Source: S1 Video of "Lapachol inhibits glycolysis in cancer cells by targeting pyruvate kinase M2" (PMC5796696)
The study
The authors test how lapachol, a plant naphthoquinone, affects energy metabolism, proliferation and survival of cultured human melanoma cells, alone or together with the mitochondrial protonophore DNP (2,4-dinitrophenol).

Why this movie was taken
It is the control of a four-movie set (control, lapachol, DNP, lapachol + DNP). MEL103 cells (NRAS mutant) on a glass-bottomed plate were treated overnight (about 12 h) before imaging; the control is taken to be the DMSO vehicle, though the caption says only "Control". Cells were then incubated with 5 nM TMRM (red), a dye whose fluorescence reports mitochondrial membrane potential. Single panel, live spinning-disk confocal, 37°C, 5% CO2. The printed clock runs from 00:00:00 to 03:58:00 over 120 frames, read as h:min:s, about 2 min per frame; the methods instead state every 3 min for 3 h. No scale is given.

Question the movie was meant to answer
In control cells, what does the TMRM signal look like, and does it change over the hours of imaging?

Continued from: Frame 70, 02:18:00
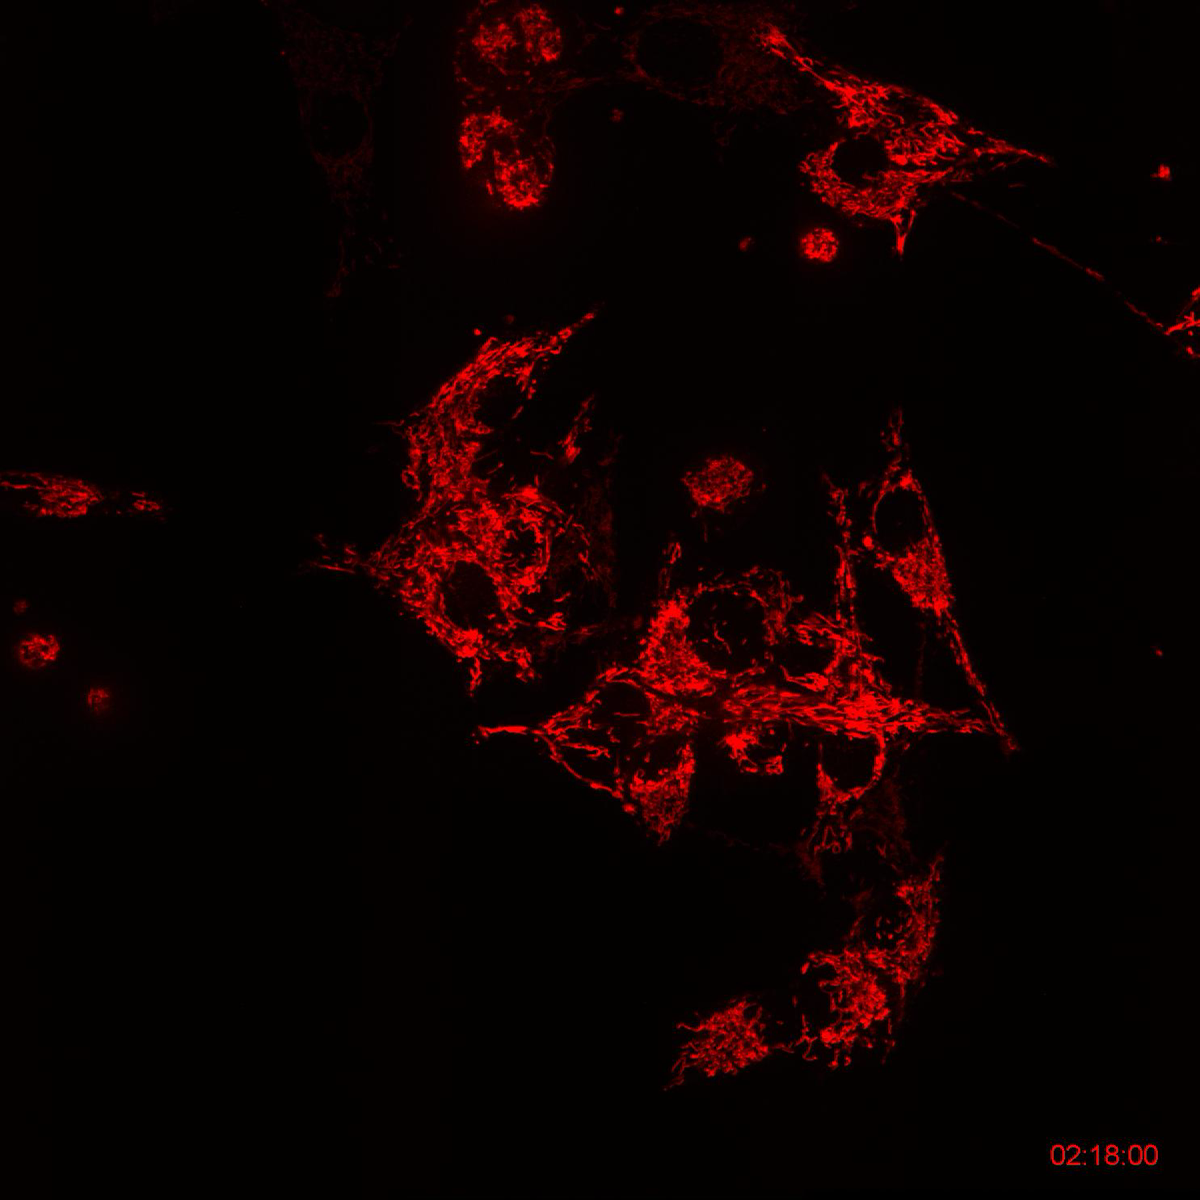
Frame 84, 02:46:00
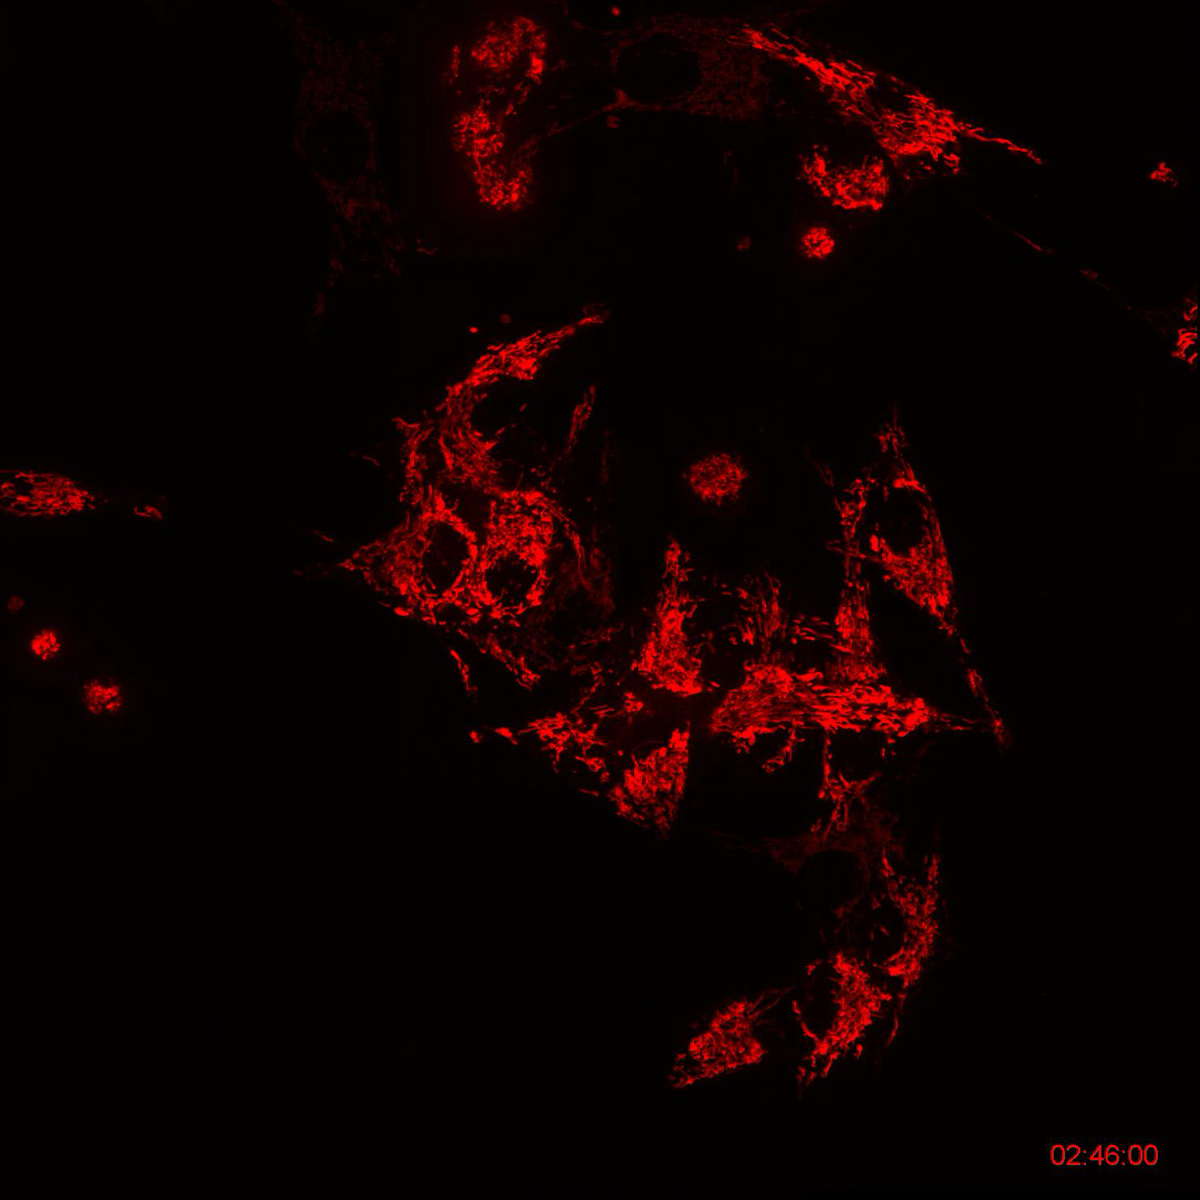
The melanoma cells keep their mitochondria energised while the shared layout at the cluster base separates into compact groups. The left end of the long band recedes between about 02:28 and 02:42, leaving a dim gap and a dense, blunt mass beside still-parallel files. The left-hand cell's thin rim breaks up as its mitochondria concentrate in a bright lower wedge. The triangular cell loses its closed rim by 02:32 and packs mitochondria into a tapering column. Cell contraction with microtubule-based transport could explain these shifts; the organelles stay bright, so voltage loss is unlikely.

In the large central mass, each nucleus gains its own mitochondrial ring from 02:28, making two closely apposed cells more likely than one binucleate cell.

The upper-right round cell becomes compact and its signal separates from its neighbour's, reversing its flattening. In the lower of the top-edge round cells, the two masses become an uneven column, giving no support for division.

The faint cells remain faint with dark nuclei, yet they are active. The top-edge one gathers its scattered files into a single line of mitochondria that, by 02:46, runs from a knot beside its nucleus to the lower round cell, probably along an extending process. Low TMRM signal has not stopped this cell from reshaping.

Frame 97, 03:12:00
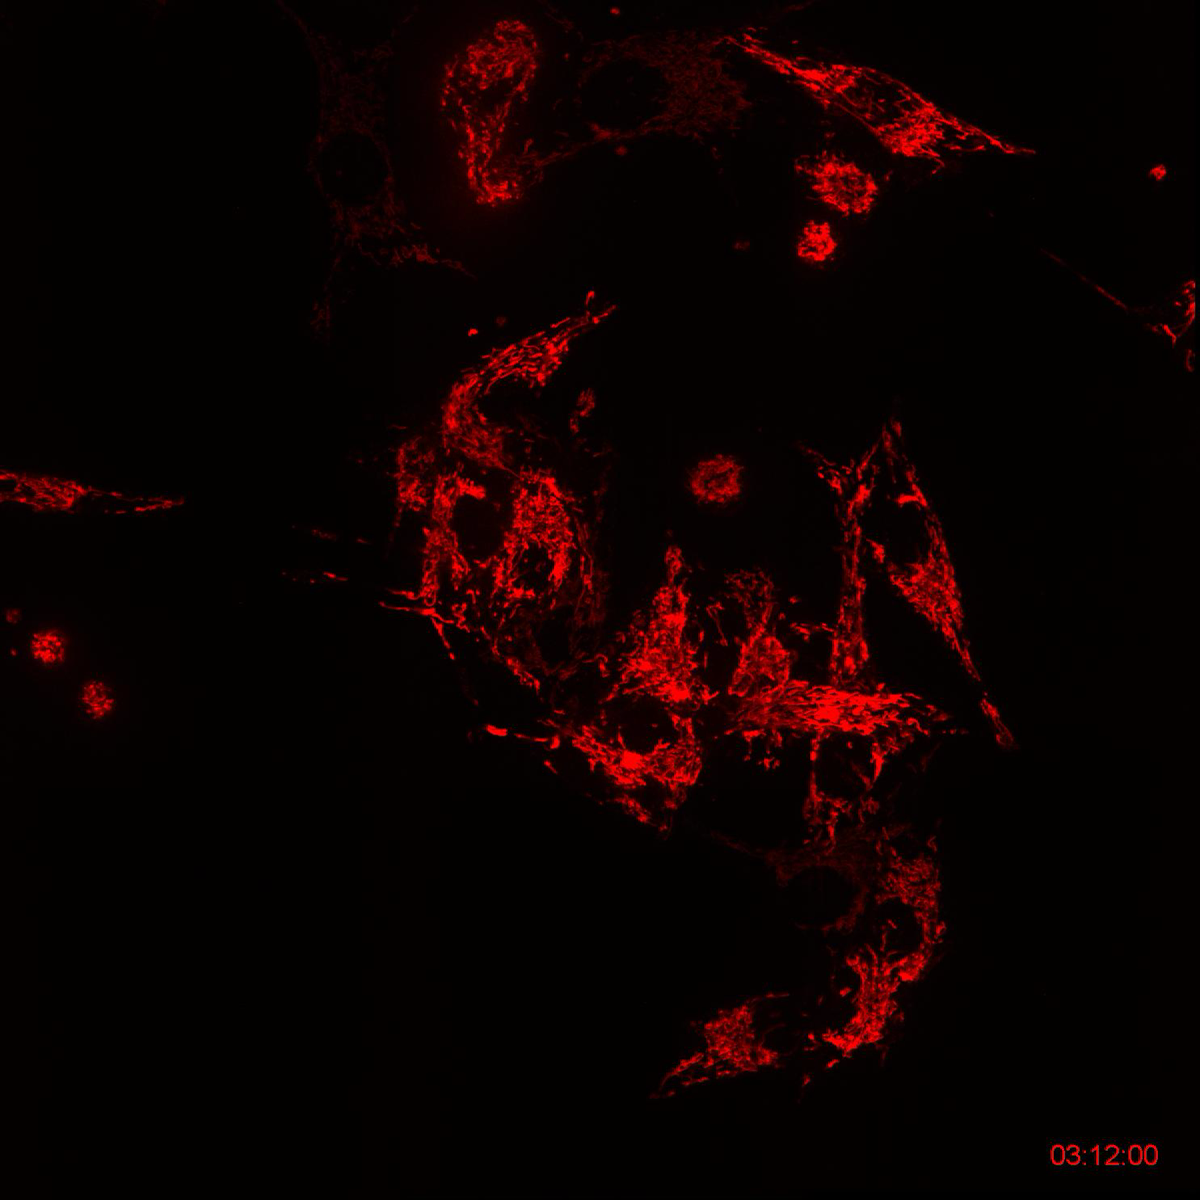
The melanoma cells stay energised past three hours while they pull in edges and regroup mitochondria. In the central pair, the left cell withdraws its pointed side from about 03:00. Its nucleus shifts away from that tip, and by 03:12 only thin, broken files of bright mitochondria remain outside the body. Probably actomyosin drew the edge in, leaving mitochondria in narrow processes.

At the cluster base, the left-hand cell's bright wedge joins the neighbouring group into a cup beneath its nucleus by 03:00, which nearly closes into a ring by 03:08. The earlier split was therefore temporary, and the dim gap was at least partly a nucleus. The isolated cell regroups mitochondria within the short remaining part of its process, reaching only about two-fifths as far as at 36 min, so the earlier withdrawal has not been reversed.

The lower top-edge cell's column now merges with the one above into a single loop, so they may be one cell. Beside it, the two faint cells extend toward each other: the top-edge one keeps its mitochondrial line along the loop's lower end, and the upper-left one pushes a branch of threadlike mitochondria in that direction. Their low signal accompanies continued protrusion, not collapse.

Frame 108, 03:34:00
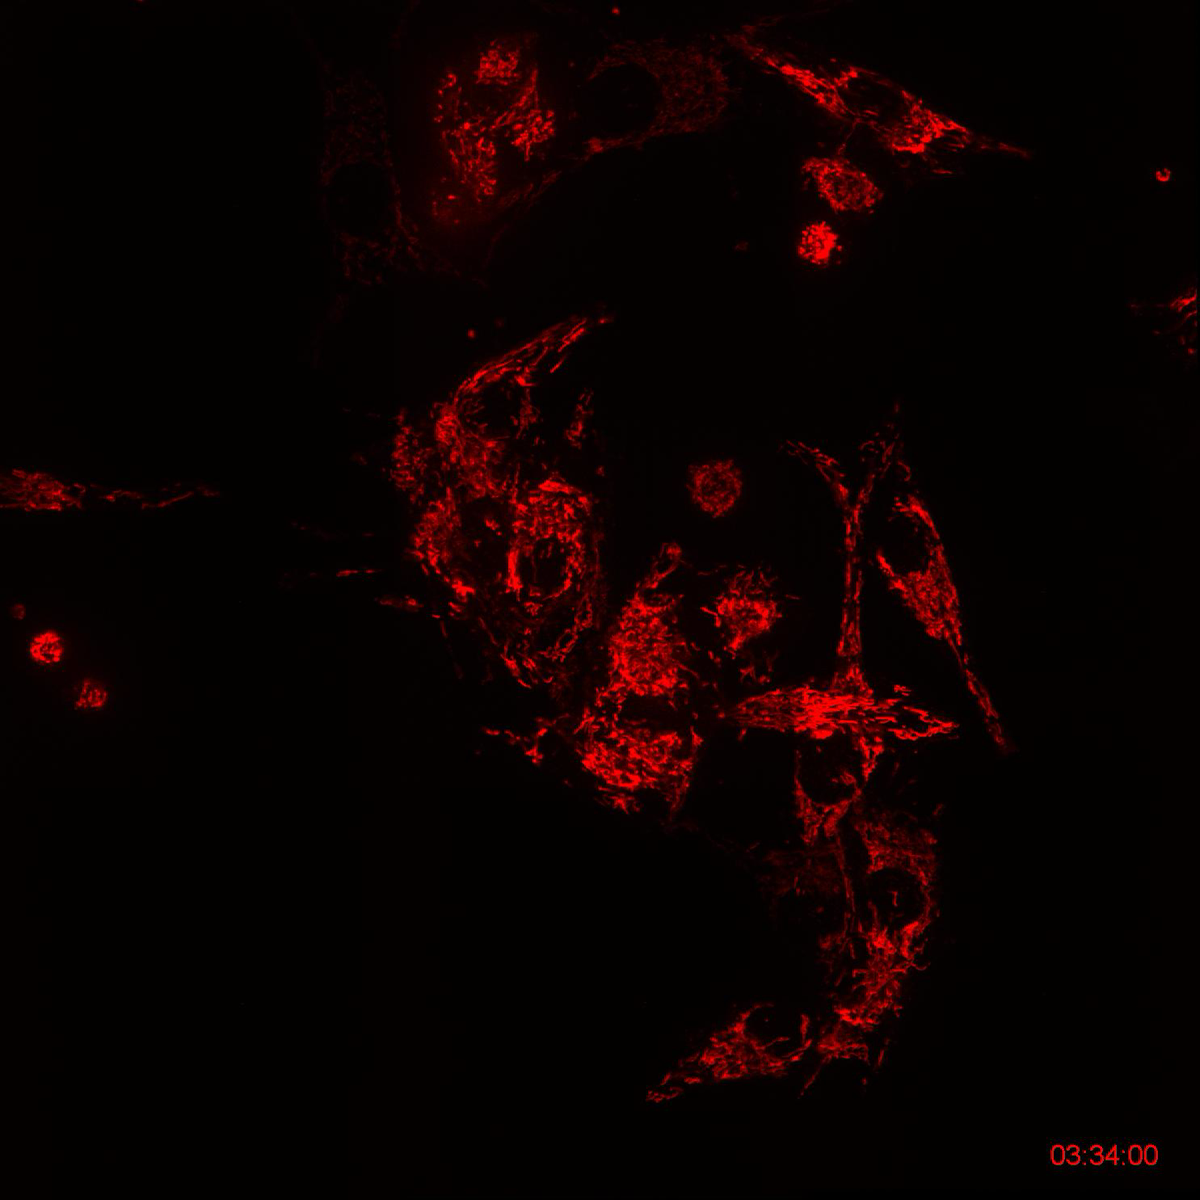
Most melanoma cells keep their mitochondria energised while some detach from neighbours and compact. The cell between the triangular and spindle cells draws its mitochondria off the parallel band by 03:16, then gathers them into a small, bright, star-shaped mass. The band stays aligned without it, so this cell was overlapping the band rather than forming part of it. The triangular cell's column broadens as its tip empties, and the basal cell packs its cup into a dense mass below its nucleus. Contraction with inward transport could explain all three.

The top-edge loop changes most. Its lower end disperses by 03:20, and by 03:34 separate clumps of short mitochondria sit in a faint haze. Rounding up with mitochondria above or below focus is likely; fission, stress or partial voltage loss is possible, and division is not shown.

The faint cells look weaker at 03:34, but bright cells dip at the same time and had already dipped and recovered around 03:18, so a shared focal or illumination change is the better explanation than new dye loss. The top-edge faint cell has meanwhile lengthened its mitochondrial line past the loop toward the upper-left faint cell.

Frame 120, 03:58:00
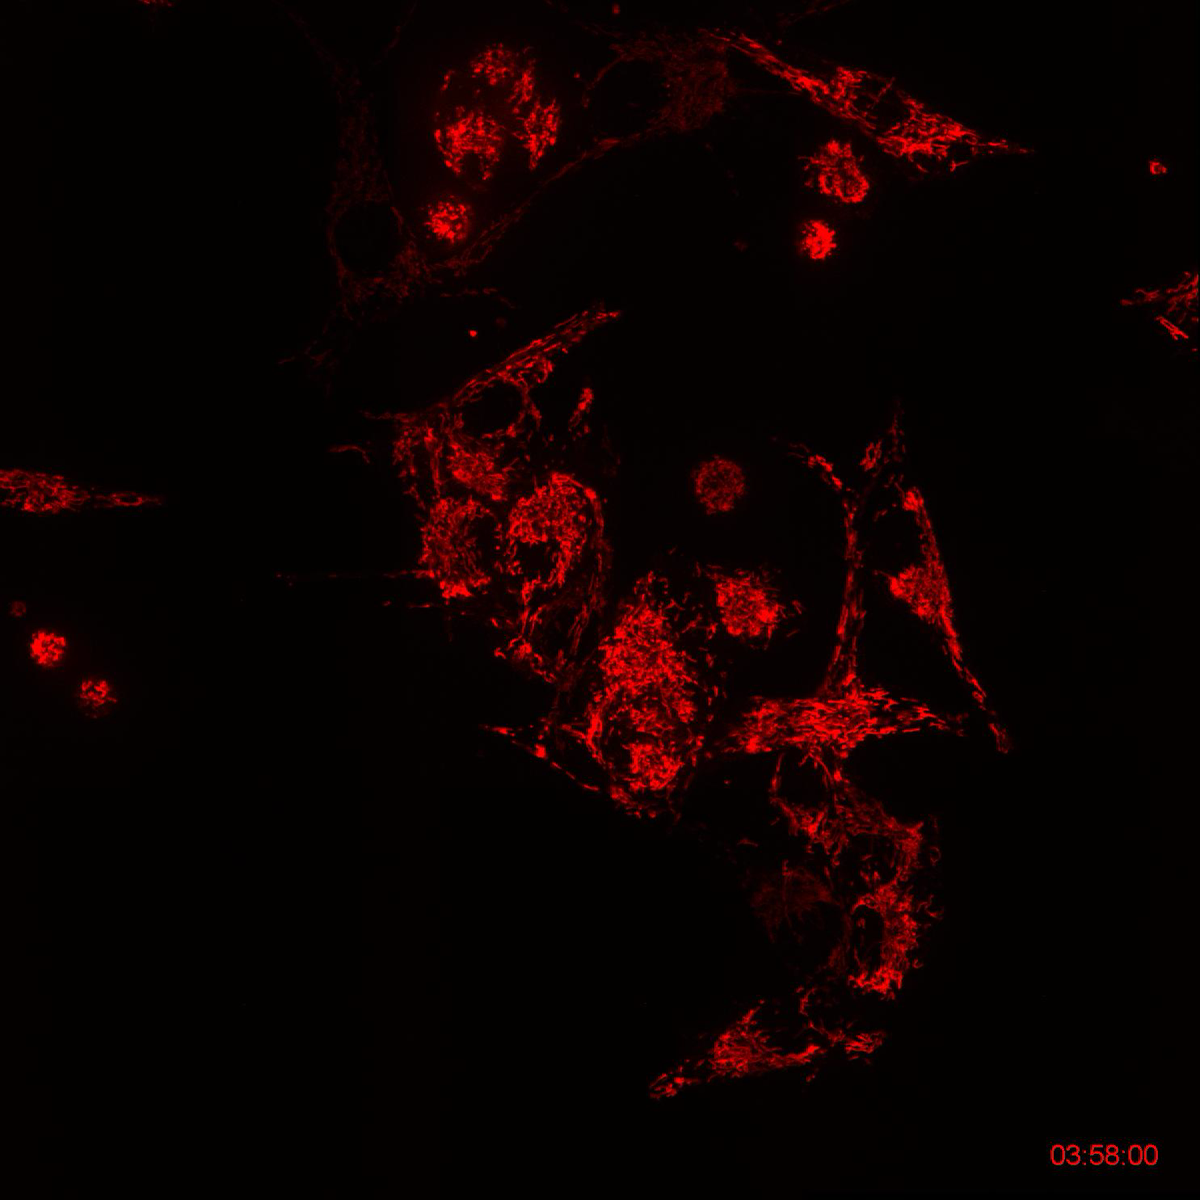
The melanoma cells reach the end near four hours with most mitochondria still energised and mobile. At the cluster base, the dark gap between the triangular and basal cells fills from about 03:46, and by 03:54 their mitochondria form one continuous field. Spreading or overlapping cells, or nuclei moving out of the optical section, could do this; fusion is not shown. The long band persists beside them.

At the top edge, the faint haze below the loop condenses from 03:38 into a small, bright round body. This favours a separate rounded cell there, correcting the one-cell reading; a cell fragment or division product remains possible. Around it, the two faint cells meet: the top-edge cell's long line of mitochondria curves beneath the round body and by about 03:50 reaches the upper-left cell's network. Dim cells can evidently still build and supply a long process; whether their membranes touch is not shown.

Overall, this control retains TMRM in most cells for hours, without abrupt or field-wide depolarisation. The signal outside the fading cells nevertheless ends about a quarter below its start and 40% below its early peak. Brief dips that partly recover point to focus, and bleaching or a small fall in voltage cannot be excluded, so the baseline is stable in pattern rather than in exact brightness.

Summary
The melanoma cells pump protons out of the mitochondrial matrix, and the resulting voltage draws in TMRM. Most cells kept the dye in discrete mitochondria from 00:00 to 03:58, so they stayed energised while changing shape. Mitochondria moved with the cells, probably along microtubules as actomyosin and adhesions reshaped the edges. Between 00:00 and 00:36 several cells spread, although focus contributed. The isolated cell's process held mitochondria most of the way to the cluster from the start, lost most of them between 00:40 and 00:46, and later regained them only near the body. Parallel files at the cluster base lengthened from about 01:08, and a band of them remained at the end. From about 02:28 some cells drew mitochondria into compact groups, and two basal neighbours' mitochondria formed a continuous field by 03:54. Four cells followed a different course: they faded between about 00:30 and 01:20 and then stayed faint. Two of them went on extending, and their mitochondrial files met by about 03:50.

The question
Control cells show TMRM in bright, punctate to threadlike mitochondria around dark nuclei and along processes, with little cytoplasmic signal. In most cells this pattern persists: 00:00, 00:32, 01:02, 02:46 and 03:58 all show it, without abrupt loss. Brightness does drift. Outside the fading cells, the lit signal peaks in the first 40 min, then declines slowly to about a quarter below its start and 40% below its peak, with short dips near 03:18 and 03:34 that partly recover. A minority of cells fade much further: the upper-left cell loses about three quarters of its signal by 01:20. The movie therefore answers the question partly. It clearly shows sustained dye retention, but not constant voltage, because focus shifts, bleaching and, early on, some saturation affect brightness. The clock and methods also disagree on frame interval, so rates are uncertain. Lapachol's effect cannot be judged from this control alone.

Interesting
1. Four cells fade while neighbours stay bright, then hold a low signal. The upper-left cell lost dye without spreading further, so flattening alone is not enough there, and it and the top-edge cell kept sharp networks and extended until their files met. They may have lower mitochondrial voltage, lower plasma-membrane voltage, which also shapes TMRM uptake (PMC4942067), or stronger dye export, since the parent rhodamine is a P-glycoprotein substrate and TMRM may be too (PMC12213397). The divergence is clear; its cause is uncertain. Z-stacks with a voltage-insensitive mitochondrial marker, a plasma-membrane voltage probe, an efflux-pump inhibitor and a final uncoupler would separate these.

2. The isolated cell's process empties of mitochondria within about six minutes, from the far end inward, and is only partly reoccupied. Transport could match energy supply to protrusion, or the process itself could retract. I am confident of the redistribution, but not of its mechanism or function. A membrane marker, with microtubule or kinesin and dynein disruption, would test it.

3. A long mitochondrial band persists at the cluster base while a neighbour detaches from it by 03:16. Overlapping processes with stable, bundled microtubules are likely; transfer between cells is possible but not shown. Membrane and tubulin labels would locate the borders, and photoactivating one cell's mitochondria would test transfer.

